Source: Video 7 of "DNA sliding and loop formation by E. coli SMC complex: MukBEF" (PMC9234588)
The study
Purified E. coli proteins are mixed with DNA in flow cells, without cells, and imaged by TIRF microscopy to test how MukB, its partners MukE and MukF, and ATP affect DNA. In one assay, 48.5 kbp lambda DNA is tethered by both ends to a PEG-coated surface.

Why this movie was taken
The text cites video 7 for MukB-EQ, a mutant that binds ATP but cannot hydrolyse it, added to doubly tethered lambda DNA at 10 nM or more. Whether this movie has ATP is not stated. DNA is stained with Sytox orange; MukB can carry Cy5 at its hinge. The microscope places two emission channels side by side, so the two halves are probably the same field in two colours; which half is which is not stated. The movie caption gives only a number, so the match is not certain; wild-type MukB-Cy5 on over-stretched DNA (video 5) is another possibility. Clock in seconds, 14.0 to 50.0 s in the usable frames; scale bar 2 µm.

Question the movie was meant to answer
Does the shape or brightness of the tethered DNA change with this MukB present, and where is signal found along it?

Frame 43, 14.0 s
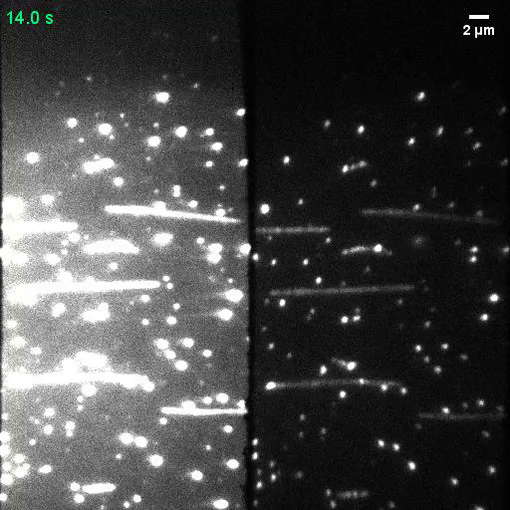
Single lambda DNA molecules lie tethered to a passivated surface, and 14.0 s is when the bacterial SMC protein MukB on them comes into view. Until then only the fainter half was lit and showed the same tethers as smooth, complete lines. Two other movies of this study use the same split view: that half shows DNA, and the other half, once lit, shows mostly diffuse background. So the fainter half is almost certainly Sytox-stained DNA and the brighter half MukB-Cy5, with roughly a tenth of each leaking into the other. A MukB dimer has two long coiled-coil arms joined at a hinge, with ATPase heads at the far ends. In other work, MukB alone hydrolyses almost no ATP and MukF switches hydrolysis on (PMC5812716). If this is the MukB-EQ movie, it shows binding without turnover; neither ATP nor the mutant is confirmed here.

MukB already coats every tethered DNA from end to end. Its signal is saturated, so the evenness of the coat cannot be judged yet. The longest DNAs span about 14 µm against a 16.5 µm unstained contour, leaving little slack to gather. A short bowed DNA spans about 5 µm, and two tethers run off the field. The DNA view also contains most of the compact spots, so these are mainly DNA bodies that carry MukB. Without a protein-free frame, any compaction before filming cannot be judged.

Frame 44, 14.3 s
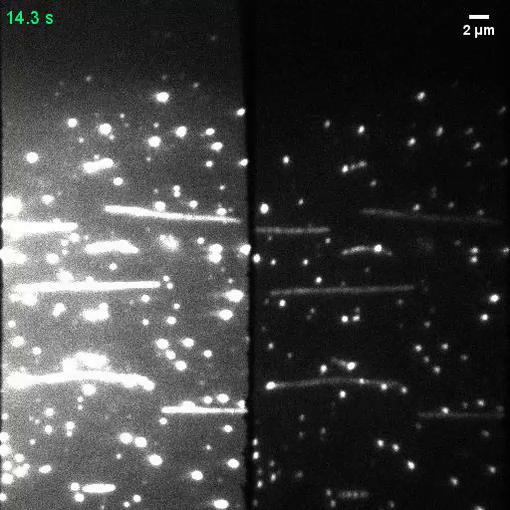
The MukB-coated DNA is mainly fluctuating thermally over this third of a second, with no sign that MukB is gathering it. The lowest long molecule bows about 0.15 µm more at mid-span in both the DNA and MukB views while its ends stay put, as expected of a tether with some slack. The bright points along it barely move and were already bright in the DNA view before the MukB light came on, so they hold concentrated DNA as well as any MukB; some may be surface attachments.

One diffuse body between the tethers moves by roughly 0.8 µm and blurs in both views, while most compact spots stay still. A similar body was visible in the DNA view less than a second before 14.0 s, so it is probably a loose DNA coil carrying MukB, free in solution or held by one end.

The MukB lines and the MukB background both start to dim as soon as they are illuminated. That timing fits Cy5 bleaching and says nothing about compaction or unbinding.

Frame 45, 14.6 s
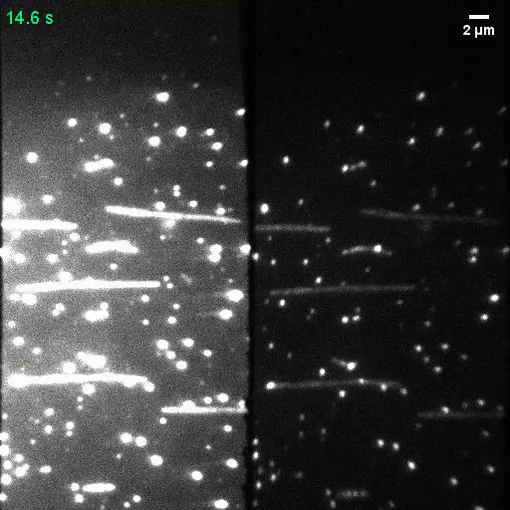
The tethered DNAs are still fluctuating thermally, with no sign that MukB is gathering them. The lowest long molecule loses its mid-span bow while both ends stay anchored, and its MukB coat moves with it. A bow that grows and relaxes within a fraction of a second fits slack DNA bending freely, whereas steady compaction should take up slack and keep it. The bright points along it again hold position while the DNA between them shifts, so some of these DNA-rich points are probably surface-attached.

The diffuse body has moved about 2 µm and now lies beside the upper long tether in both views. That step is large for a free lambda coil, so a smaller fragment, residual flow or a loose DNA swinging from one anchor are all possible. Contact is not evidence of MukB bridging unless it stays.

The MukB lines and background keep dimming together. The DNA view loses brightness too, but mainly the part leaking in from MukB, so bleaching of Cy5 is still the likeliest cause.

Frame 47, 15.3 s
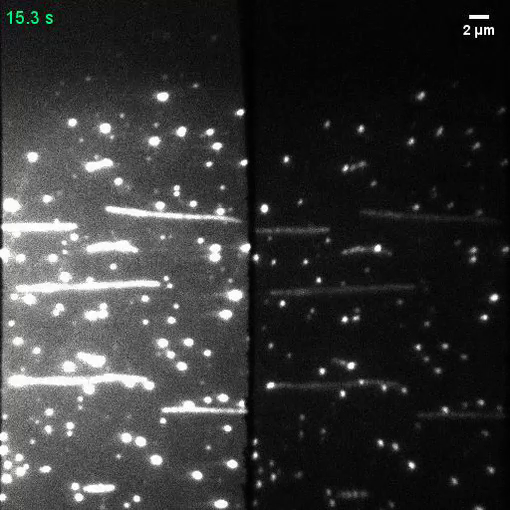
The diffuse body beside the upper long tether has gone in both views, so the contact was a brief encounter and gives no evidence of lasting MukB bridging. It was probably loose DNA that diffused or was carried out of the thin TIRF illumination layer, though a coil swinging on one anchor could still return.

The lowest long molecule bends differently on either side of a bright point roughly two-thirds along it. The longer arm drops by about 0.15 µm, in the DNA and in its MukB coat alike, while the short arm stays arched and the point holds still. The kink suggests the DNA is pinned there, leaving two slack segments that fluctuate separately. The point carries far more DNA than the neighbouring line, so it could be a surface-held DNA body or a knot of DNA and MukB stuck to the surface.

No tether gains a growing cluster. After 1.3 s of illumination the MukB background has dropped by more than a quarter and the MukB signal on the long tethers has fallen too. Photobleaching explains this better than protein loss, because it began with the light.

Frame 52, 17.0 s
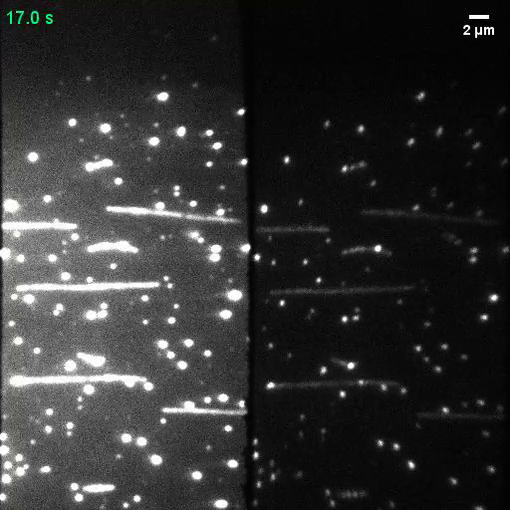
The tethered DNAs keep fluctuating over these 1.7 s, so MukB is still not visibly gathering them. The lowest long molecule loses its kink by 16.4 s and arches smoothly through the stationary bright point, so pinning there is less certain and transient bending could have made that kink. As its longer arm rises, the DNA separates from a fixed spot below, so that spot was a neighbour on the surface and not a bound cluster.

A dim notch develops in the MukB coat of the upper long tether near mid-span, clear by 17.0 s. The DNA view shows no matching break, so the DNA is intact there and this stretch simply carries less visible MukB-Cy5. Either fewer MukB dimers sit there or more of their dye has bleached.

A loose body appears below this tether at 15.6 s, disappears, and a fainter one appears there at 17.0 s in both views. Repeated visits fit a DNA coil swinging on one anchor, though separate drifting coils remain possible.

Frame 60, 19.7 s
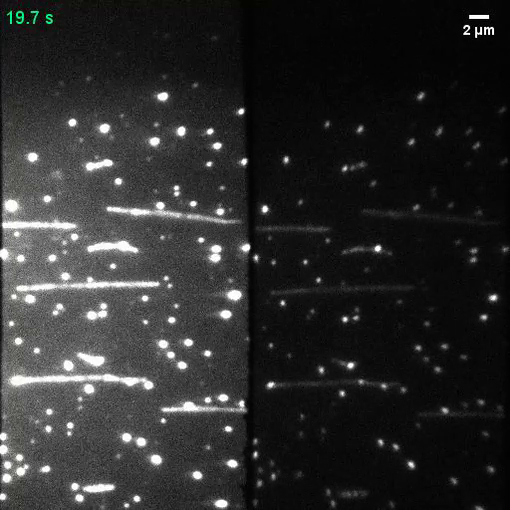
The tethered DNAs continue to bend with their MukB coat over these 2.7 s and show no sustained gathering. The lowest long molecule again bends differently on either side of its stationary, DNA-rich bright point: the longer arm sags at 18.3 s and re-arches by about 19 s, then by 19.7 s the shorter arm has lost its arch and descends almost straight to its anchor. Repeated bends at one fixed place make pinning more plausible, probably by a surface contact or a stuck knot of DNA and MukB, although slack fluctuating on both sides could still produce them.

The notch in the MukB coat of the upper long tether stays at the same place, at about 0.7 of its flanks, while the DNA view remains continuous. A notch that stays put and is missing from the DNA view fits a MukB-poor or more bleached stretch and not a passing change in height. Elsewhere the coat is still continuous from end to end.

The loose body blurs at 17.3 s and is gone by 18.1 s. A faint one at 19.7 s lies about 15 µm away, probably a different drifting coil.

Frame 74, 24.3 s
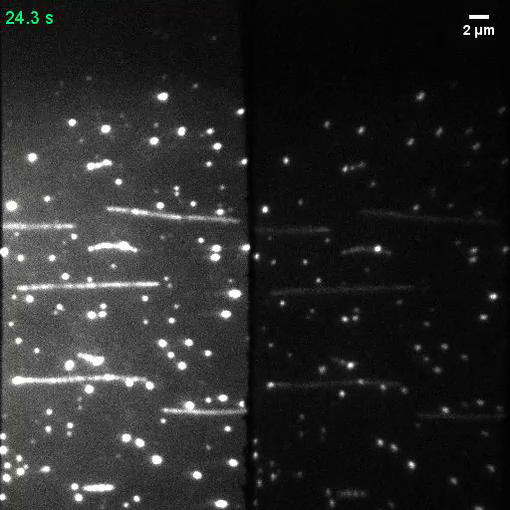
The tethered DNAs keep bending over another 4.6 s, so the MukB coating them is still not pulling in their slack. On the lowest long molecule, the shorter arm has arched again by 20.3 s and stays raised through 24.3 s, leaving behind a bright spot that it had crossed. The spot does not move with the DNA in either view, so it is probably a surface-held DNA body carrying MukB, separate from this molecule. The bright point at the bend remains on the DNA, so pinning there is still possible.

A small body brightens beside the middle long tether at 22.6 s and is gone by 23.6 s, probably another passing DNA coil and not a bridge.

The far segment of the upper long tether blurs at 23.6 s and sharpens by 24.3 s, as expected of DNA moving in the TIRF layer, yet the notch in its MukB coat stays at the same place throughout. Nearer one anchor, about 2.7 µm along, this tether also carries a patch with nearly twice its median MukB signal. A fixed pattern of dense and sparse MukB is therefore emerging as the dye fades. The background now falls more slowly than the coat, which fits bleaching of bound Cy5 better than weaker illumination.

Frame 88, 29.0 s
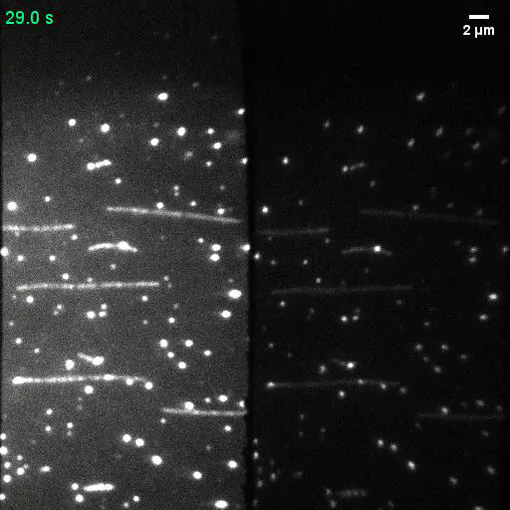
The tethered DNAs continue to bend thermally for another 4.7 s, so the MukB on them is still not taking up visible slack. The left-hand upper tether sags by about 0.3 µm, and the short arm of the lowest long molecule stays arched, showing that slack remains. A small bump near one end of the middle long tether at 25.0 s is gone by 26.0 s; it was probably a passing coil or a brief local fluctuation, not a stable loop or cluster.

The MukB coat fades by about a quarter on the middle tether while its background falls only about 5%, so weaker illumination is a poor explanation. Bleaching of bound Cy5 without enough fresh protein arriving is the likeliest, though MukB loss cannot be excluded. On the upper tether the dense MukB patch stays about 2.7 µm from its anchor, with no detectable sliding.

The bright point on the short bowed DNA persists in both views as its MukB line thins. It was already the brightest part of that molecule in the DNA view before the MukB light came on, so DNA is locally concentrated there, with MukB on it. Diffuse bodies still come and go away from the tethers, probably drifting DNA coils.

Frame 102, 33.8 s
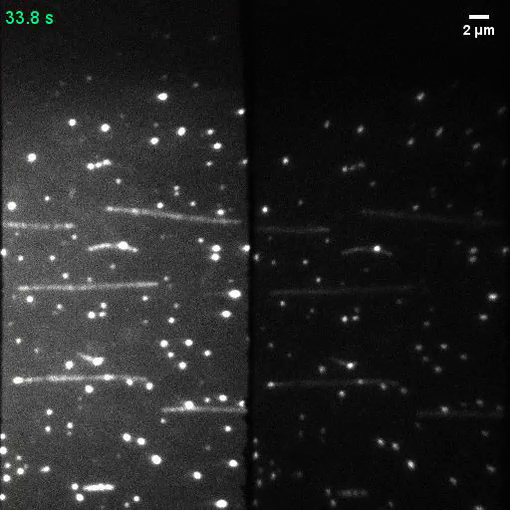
The tethered DNAs go on bending thermally, so their MukB has still not gathered visible slack after nearly 20 s of clock time. The middle long tether sags at 29.7 s, arches at mid-span by 30.6 s, then lies almost straight by 33.8 s with both ends held; DNA and MukB move together. Because the bend reverses, straightening does not mean the DNA is being taken up by protein.

MukB on the upper long tether keeps a fixed pattern: the dense patch stays about 2.6 µm from one anchor and a sparser one about 3.5 µm, and the mid-span notch stays between denser stretches. The DNA view before the MukB light came on shows no such pattern. These are therefore probably stable groups of MukB, or places where more labelled MukB survives, and any sliding is too small to see.

Loose bodies pass at 29.7 s and 30.6 s. At 32.0 s one sits beside an end of the middle tether and another near the lower right tether; both are gone by 33.1 s. These are probably drifting DNA coils, with no lasting capture that would suggest bridging.

The MukB lines fade further while the DNA-rich point on the short bowed DNA persists.

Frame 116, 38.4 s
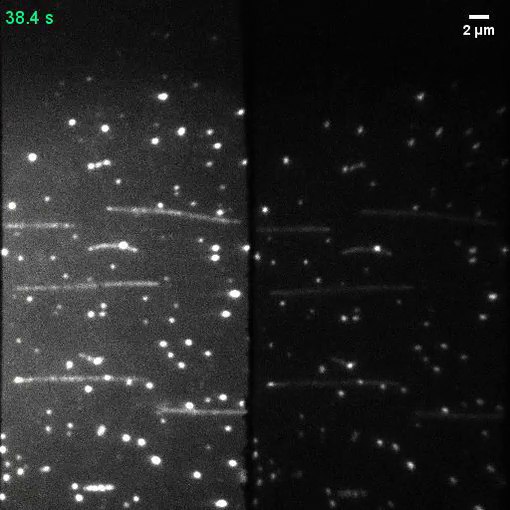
The tethered DNAs still bend thermally, so the MukB coating them has not visibly taken up slack. The middle long tether carries a brighter patch at 34.3 s that is gone by 35.4 s, too brief for a stable MukB cluster. Its middle rises at 36.7 s while the far segment dips, and by 38.4 s it is nearly straight with a notch in its MukB coat at mid-span, at about half the signal of its flanks. The DNA view is continuous there, so the DNA is intact and this stretch carries less visible MukB-Cy5.

A compact patch sits on the longer arm of the lowest long molecule at 37.3 to 37.7 s and is gone by 38.1 s, another visit too short for a stable cluster. A diffuse body lies between this molecule and the lower right tether at 37.7 s. At 38.4 s that tether's near end looks blurred and about 0.7 µm longer, so a loose DNA coil probably overlaps it. A brighter body also appears among the surface spots in both views. None of these arrivals yet shows lasting capture or bridging. The point on the short bowed DNA persists without growing.

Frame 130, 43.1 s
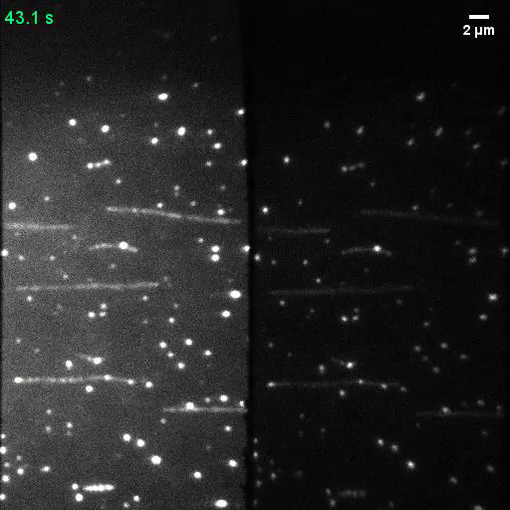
The tethered DNAs continue to fluctuate thermally, so their MukB still takes up no visible slack. The mid-span notch in the MukB coat of the middle long tether nearly vanishes at 40.0 s while the segment near one anchor dips, but it is back at the same place by 40.7 s. The tether arches at 40.7 to 41.4 s and lies almost straight again by 43.1 s, with the notch still shallowly present. At 41.8 s DNA and MukB dim together in the middle, as expected when that stretch moves higher in the TIRF layer. So there are two effects: movement dims both views briefly, while a lasting shortage of labelled MukB marks one place on the DNA.

On the lowest long molecule, the longer arm arches by 41.4 s, then flattens and leaves a bend at the stationary bright point by 43.1 s. The point stays put whichever way that arm moves, which again favours pinning, by a surface contact or a stuck knot of DNA and MukB.

The lower right tether regains a sharp end by 39.1 s, so its apparent lengthening was probably a passing coil. The bright body among the surface spots has also gone by then, and another leaves the field's edge by 40.7 s; none shows lasting capture. The point on the short bowed DNA persists without growing.

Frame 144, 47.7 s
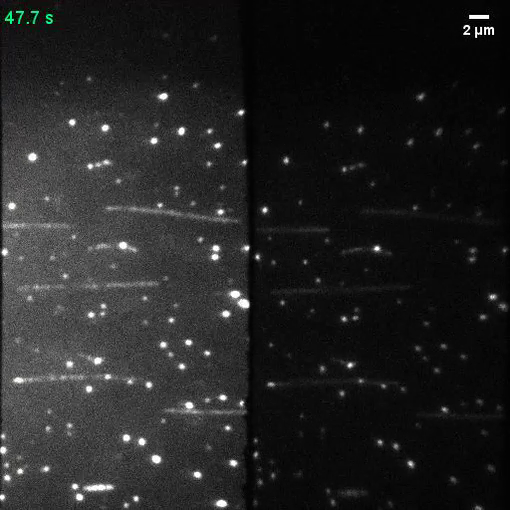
The tethered DNAs keep bending thermally, so their MukB still takes up no visible slack. On the lowest long molecule, the longer arm re-arches by 44.7 s, varies, and is raised again at 47.0 to 47.7 s. The lower right tether drops by about 0.25 µm by 47.7 s in both views and pulls away from the bright spot beside it, which holds still; that spot is therefore probably a surface-held DNA body with MukB and not a cluster carried by this DNA.

The mid-span gap in the MukB coat of the middle long tether deepens to about a third of its flanks by 46.0 s, and a second gap, at about half, shows about 3 µm away. Over 45.7 to 47.7 s the DNA view averages more than 0.9 of its flanks at both places. The DNA is therefore intact, and these are stretches where little labelled MukB remains, through bleaching or protein loss. Around 47.0 to 47.4 s the middle also dims in the DNA view, so movement within the TIRF layer adds briefly to the effect.

A loose body overlaps one end of the upper long tether at 44.7 s and is gone by 45.3 s, with no lasting capture. Another is beside a surface spot at the field edge by 47.4 s, probably a DNA coil.

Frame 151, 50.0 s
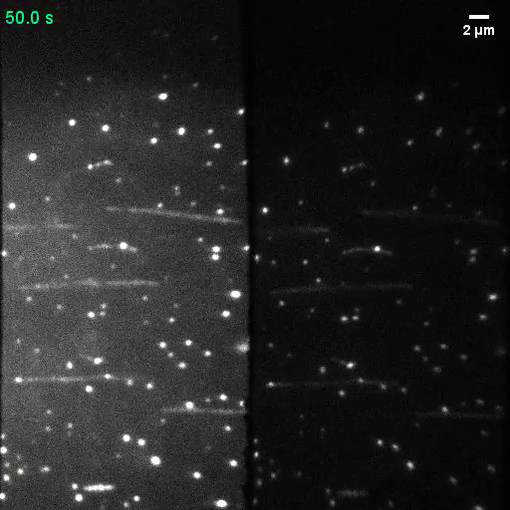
The tethered DNAs keep bending thermally after 36 s of clock time, so their MukB coat has produced no visible gathering. On the middle long tether the gaps merge into one broad dark stretch at 48.7 s, and this time the DNA view dims there too, as expected when the stretch moves higher in the TIRF layer. Both views recover by 49.3 s, so the DNA is intact. The two MukB-poor places remain as shallower dips at 50.0 s, still about half as bright as their flanks, with little or no matching dip in the DNA view. Movement explains the brief blackout, and lost or bleached label the lasting dips. The left-hand upper tether dims in both views at 50.0 s, which fits the same kind of movement.

The longer arm of the lowest molecule flattens again, leaving a bend at the stationary bright point. The loose body at the field edge disappears, returns and ends about 4 µm away, so it was not captured there.

The DNA-rich point on the short bowed DNA persists without growing. MukB is bound along all these DNAs, but without a protein-free frame, compaction before filming remains unresolved.

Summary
MukB is a dimeric SMC protein: two coiled-coil arms join at a hinge, with ATPase heads at their far ends. In other work, MukB alone hydrolyses almost no ATP and MukF switches hydrolysis on (PMC5812716). If this is the MukB-EQ movie, it tests binding without turnover, although neither ATP nor the mutant is confirmed.

The fainter half, lit alone before 14.0 s, is almost certainly Sytox-stained DNA, and the brighter half, lit from 14.0 s, MukB-Cy5. MukB coats every tethered DNA from end to end. The DNAs bend thermally between fixed ends, with the coat following: sideways movement is nearly identical in both views and no smaller after 14.0 s than before. The lowest long molecule repeatedly bends at a stationary, DNA-rich bright point, probably a pinning site. Loose DNA coils pass without lasting capture.

The MukB signal falls from the moment it is lit, and the signal leaking into the DNA view roughly halves within about 1 to 3 s. Cy5 bleaching is the likeliest cause, though MukB loss cannot be excluded. As it fades, a fixed pattern of patches and gaps appears. On the middle tether, gaps deepen by 46.0 to 48.7 s and are still present at 50.0 s where the DNA is intact.

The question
DNA shape does not change progressively. The spans stay at about 14 µm for the long tethers and 5 µm for the short one, but fixed ends would hold them anyway. The better evidence is that sideways bending persists, at about 0.12 µm standard deviation on the middle tether, and no DNA focus grows. DNA brightness returns close to its level before 14.0 s once the leaked MukB signal has gone, with no sign of DNA loss. MukB lies along whole tethers, with denser patches and on DNA-rich points. So the movie shows extensive binding without visible further compaction. It does not show whether compaction happened earlier, and 36 s is short: in another movie of this study, DNA gathers into foci over minutes. Nearly taut DNA also offers little slack.

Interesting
On the upper long tether, a dense MukB patch stays about 2.6 µm from its anchor for nearly 30 s, while the DNA view before 14.0 s has no matching spot. MukB there probably binds stably in a group and does not slide, although uneven bleaching could exaggerate the pattern. Confidence is moderate. Two labels on MukB, or brief widely spaced exposures, would separate these.

The bright point on the short bowed DNA holds at least half of that molecule's DNA signal, so it probably stores compacted DNA with MukB on it. In other work, MukB without ATP can constrain loops in plasmid DNA (PMC8934648). A second DNA body lying there is an alternative. Confidence is moderate for concentrated DNA and low for MukB as its cause; a high-salt wash would test it.

All 80 compact spots measured in the DNA view also carry MukB, and they barely move. They may be singly tethered DNAs that MukB has already condensed, or DNA adsorbed to the surface; confidence is low. Filming the same field before adding MukB would decide. The beaded segment near the lower edge, about 3 µm long, is also beaded in the DNA view, so its beads are uneven DNA and not protein clusters alone.

